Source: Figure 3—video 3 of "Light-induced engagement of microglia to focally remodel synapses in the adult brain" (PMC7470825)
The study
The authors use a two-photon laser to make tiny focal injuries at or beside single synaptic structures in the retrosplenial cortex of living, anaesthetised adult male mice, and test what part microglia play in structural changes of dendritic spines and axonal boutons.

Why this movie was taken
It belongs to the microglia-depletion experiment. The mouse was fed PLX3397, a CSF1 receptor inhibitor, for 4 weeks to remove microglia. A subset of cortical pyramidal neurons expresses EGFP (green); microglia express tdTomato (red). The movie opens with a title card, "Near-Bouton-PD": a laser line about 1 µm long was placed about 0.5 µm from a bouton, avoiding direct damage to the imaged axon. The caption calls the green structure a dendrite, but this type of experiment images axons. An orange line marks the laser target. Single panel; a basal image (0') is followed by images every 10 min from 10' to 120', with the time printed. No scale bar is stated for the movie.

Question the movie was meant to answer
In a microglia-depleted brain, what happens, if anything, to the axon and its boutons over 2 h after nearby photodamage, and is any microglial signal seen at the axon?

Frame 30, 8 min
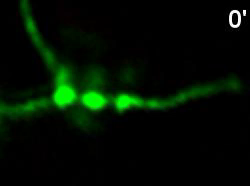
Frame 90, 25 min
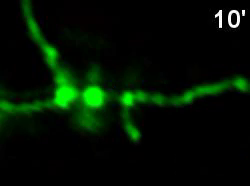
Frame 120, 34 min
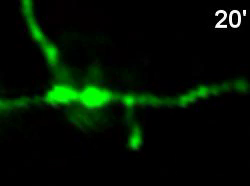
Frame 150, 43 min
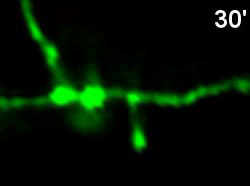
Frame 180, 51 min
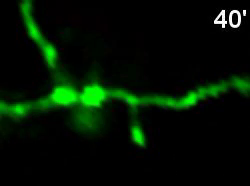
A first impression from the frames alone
A side process appears within 10 min at the untargeted neighbouring bouton and lasts 2 h without visible microglia. The basal image shows only a small point on the lower edge of this bouton. By 10' a process longer than the laser line leaves it, and it is present in every later image. It grows from a neighbour rather than the challenged bouton and points away from the damage, so simple attraction to the injury would not explain it. No tdTomato signal reaches it, so visible microglial contact is not required for it to appear or last. A spreading calcium, ATP or glutamate signal acting on actin is a guess. A pre-existing stub or an oblique process brought into focus remains possible.

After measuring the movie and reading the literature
Bouton side branch is the paper's marked filopodium
After a tiny laser injury in one mouse whose microglia had been removed, a bulb-tipped side branch appeared on a neighbouring swelling of a nerve fibre within ten minutes and stayed for two hours, but the paper's own figure already marks this very branch as a filopodium and counts such events.

Two tests this claim needs cannot be run: the z-stacks before and after injury, and sham-laser axons. What follows concerns one process on one axon.

An axon in the retrosplenial cortex of a microglia-depleted mouse carries three boutons in a row, and the laser was drawn beside the middle one. The first reader saw a side process at the third bouton, pointing away from the laser, by 10' and for two hours.

That is confirmed. The space below the bouton is black at baseline (maximum 2 of 255) and holds a process in 12 of 12 later images. An equal strip along the axon stays black in all 13. The process is about 3.5 um long if the figure's bar is 3 um, with a bulb on a thin neck. No red pixel passes a test that fires in every image of two movies with microglia.

Some measurements count against new outgrowth. At the same step a nearby varicosity doubles relative to the shaft and the right axon end brightens, so the imaged slab may have shifted locally. Whole-image measures look ordinary but do not exclude this. The text says filopodia were absent at baseline, yet Figure 1E4 plots one mouse with them. I put genuine photodamage-associated outgrowth at about 0.75.

The paper already holds the event. Figure 3E1 shows this axon with 'F' on the process in three panels and the parent bouton marked lost. After depletion, 7 of 20 axons still formed filopodia, against 13 of 20 in post-treatment controls, with unchanged length and stability. Filopodia from boutons adjacent to the target are shown with microglia present. The figure title's 'prevents' is thus stronger than its data.

The interpretation is partly supported. Visible microglial contact was not needed in this one case, in a brain where depletion is well documented though not absolute. Direction cannot be judged from one axon; in Figure 1 video 6 a tall process points toward the laser side. Calcium and actin were not measured here. Related work finds activity-evoked bouton filopodia, with calcium elevation in slices of the same GFP line and F-actin in culture, which makes a microglia-free route plausible, no more.

I also tested whether the bouton's content moved into the bulb. It did not come out well: bouton and bulb are not anticorrelated (rho -0.10, 12 images), the sum is not conserved, and the bouton is still strong when the bulb appears.

The finding is real, ordinary for this experiment, and already labelled by its authors.

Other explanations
(1) Pre-existing process outside the basal slab, brought in by shift or tilt: about 0.15. For: two landmarks brighten at the same step. Against: basal maximum 2 with no halo where other out-of-plane structures leave halos; stacks of 5-10 slices at 1 um; authors scored it new.
(2) Spontaneous outgrowth unrelated to the laser: about 0.08. For: no sham, 10-min sampling, one mouse with baseline bouton filopodia. Against: the other 13 of 14 mice plotted at zero by the legend's n.
(3) Conversion of the parent bouton into a stalked terminal bouton: a sub-case, now weakened. For: bouton signal relative to shaft falls from 562 to 245 while the bulb appears. Against: among the 12 later images bouton and bulb are not anticorrelated (Spearman -0.10, p = 0.76); the sum is not conserved (562 to between 568 and 978); at 10' the bouton keeps 506 of 562 while the bulb already has 298; 62 saturated basal pixels.
(4) Swelling or retraction bulb of a cut axon: below 0.05. The parent axon is visible on both sides throughout; axotomised cases were excluded.
(5) Gain, splice or codec artefact: below 0.02.
(6) Contact by an undetected surviving microglial process: below 0.05; survivors exist but no red here.
(7) Growth directed away from injury: not testable at n = 1. In Fig 1 video 6 the tall process points toward the laser side.

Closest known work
PMC7470825 (source, opened): nearest; the same process on the same axon, labelled and counted. Left as new: nothing in the event itself; only direction, adjacency under depletion and bulb shape go undiscussed.

PMC13715708 (opened, passages): activity evokes presynaptic filopodia in culture, and 4-AP does so in cortical boutons of Thy1-GFPM slices, with calcium elevation, reduction by EGTA-AM in culture, and F-actin in the filopodia. Same: bouton filopodia in the same GFP line. Differs: no laser, no depletion, not in vivo.

PMC5964317 (opened, passages): microglial contact induces spine-head filopodia in organotypic hippocampal cultures. Differs: postsynaptic and microglia-linked.

PMC2885981, PMC12969063 (search abstracts only, not opened): axonal remodelling after whisker plucking; synaptic turnover in injured cortical axons.

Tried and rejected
Splices or repeated frames: changes only every 30 frames, as expected. Display gain: control strip and 15x view stay black. Gross refocus: correlation and sharpness ordinary, but a local shift is not excluded. Hidden red: none, with positive controls. Transfer of content from bouton to bulb: tested, not supported. Automatic search for new processes in other movies: not specific enough, as stated. Early lengths assuming a 1 um drawn line were dropped for the figure-bar scale.

